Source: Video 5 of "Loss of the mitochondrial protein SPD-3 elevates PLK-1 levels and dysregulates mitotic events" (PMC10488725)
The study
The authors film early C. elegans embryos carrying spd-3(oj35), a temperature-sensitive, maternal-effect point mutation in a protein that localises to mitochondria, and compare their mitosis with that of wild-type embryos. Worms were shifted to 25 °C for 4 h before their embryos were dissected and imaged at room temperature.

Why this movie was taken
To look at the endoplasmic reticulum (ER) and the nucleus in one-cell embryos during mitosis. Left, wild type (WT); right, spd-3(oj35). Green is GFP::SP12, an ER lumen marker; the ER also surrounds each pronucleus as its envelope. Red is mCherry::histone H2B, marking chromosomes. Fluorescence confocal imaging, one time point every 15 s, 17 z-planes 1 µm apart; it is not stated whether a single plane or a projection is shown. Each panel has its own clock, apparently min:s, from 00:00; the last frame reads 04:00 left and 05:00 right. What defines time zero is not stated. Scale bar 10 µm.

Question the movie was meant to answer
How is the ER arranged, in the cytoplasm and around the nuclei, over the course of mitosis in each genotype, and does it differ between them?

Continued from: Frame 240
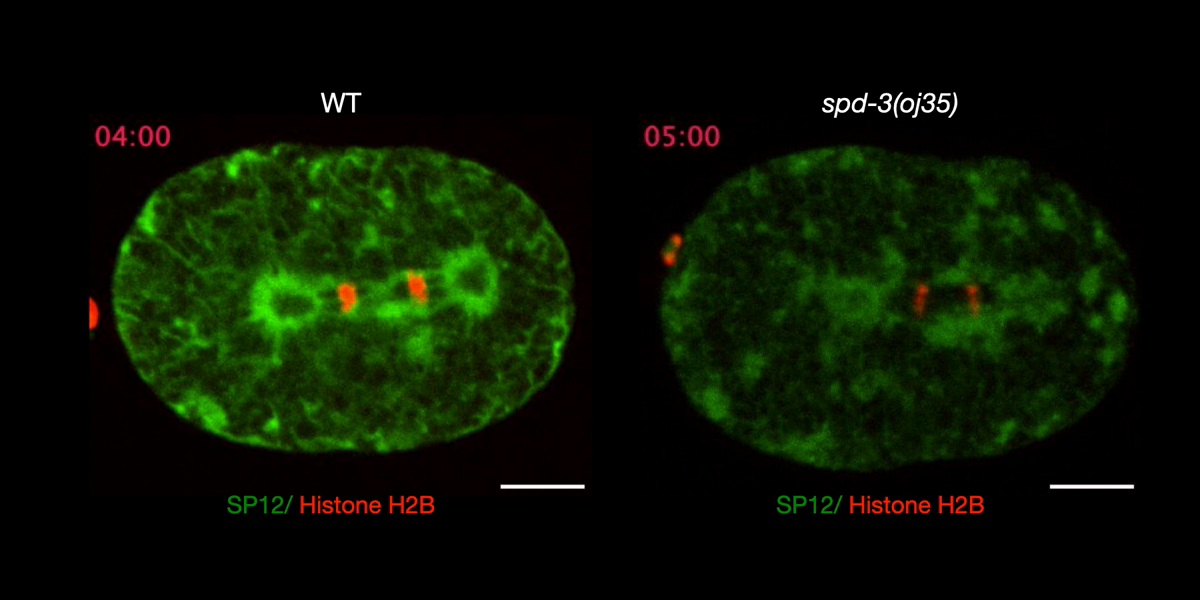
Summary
The ER is one membrane system that also forms the pronuclear envelopes. During mitosis it gathers at centrosomes and around the spindle, while membrane between the pronuclei is cut so that both parental genomes can later join in one nucleus (PMC8956289).

In wild type, the chromosomes congress on either side of the junction by 01:00 as the centrosome axis rotates. The rows meet in one plate, and the junctional membrane opens there, by 02:15. Sisters split at about 02:45 and approach their poles. The spindle elongates and rocks inside a partial ER envelope, and SP12 gathers on the chromosomes from 03:45.

The mutant follows the same sequence more slowly on these clocks. Its chromosomes leave the far rims mainly after 01:15, its rows close up by about 02:15, and rotation finishes only at 03:30. Sisters split at 03:45–04:00, about 75 s later than in wild type, then separate more slowly with little rocking. The spindle elongates at the wild-type rate, but the chromosomes do not approach the poles. Coarse ER clumps sharpen up to metaphase and soften during anaphase. Neither recording shows a closed new envelope or completed cytokinesis.

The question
The movie answers partly. Cytoplasmic ER clearly differs. Wild type has a fine network, strands radiating from the centrosomes (01:00) and a few large patches. The mutant has a sparser, fragmented-looking network with about twice the clump area from 00:00 onward, and less radial order.

Around the nuclei, both genotypes begin with closed envelopes, gather ER at both poles, lose junctional membrane and form one plate (02:45, 03:30). The junctional gap opens by 02:15 in wild type, about 30 s before the split, and by 02:30 in the mutant, about 90 s before. The mutant's extra time is therefore mostly spent after scission. Mutant pronuclei become angular, and ER flanking the spindle looks less continuous. Openings near the centrosomes were not resolved. One embryo per genotype, undefined time zero and late mutant blur (05:00) limit the comparison, but three companion movies with other markers also show mutant anaphase 60–75 s later than wild type on their clocks.

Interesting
1. Mutant pronuclei start farther from mid-embryo, toward the presumed posterior (about 57% of length, against 47%), rotate late and rock little. This suggests weak microtubule–dynein pulling, perhaps from low ATP, yet normal elongation argues against a general loss of force. The missing approach to the poles points instead to kinetochore microtubules. Confidence is moderate. Test by tracking centrosomes and chromosomes in many embryos, measuring pole speeds after spindle severing, and measuring ATP.

2. The mutant plate is longer and thinner (about 7 µm at 03:45, against 5.5–6 µm in wild type at 02:30, each the last frame before splitting), with chromosomes resolved as separate dots. Longer plates recur in two companion movies. Weaker lateral packing by the spindle or altered condensation could explain this. Confidence is moderate for the length, low for the cause. Test with three-dimensional plate measurements and tubulin and condensin markers.

3. The ER clumps precede envelope opening and outlast anaphase onset, so they are probably not a product of mitotic delay, but their contrast with the network rises by about 40% by metaphase, so mitosis intensifies them. They could be stacked sheets or ER collapsed around misplaced mitochondria. Confidence is high that they persist here, low on cause. Test by co-imaging mitochondria, electron microscopy, and rescue with wild-type SPD-3.

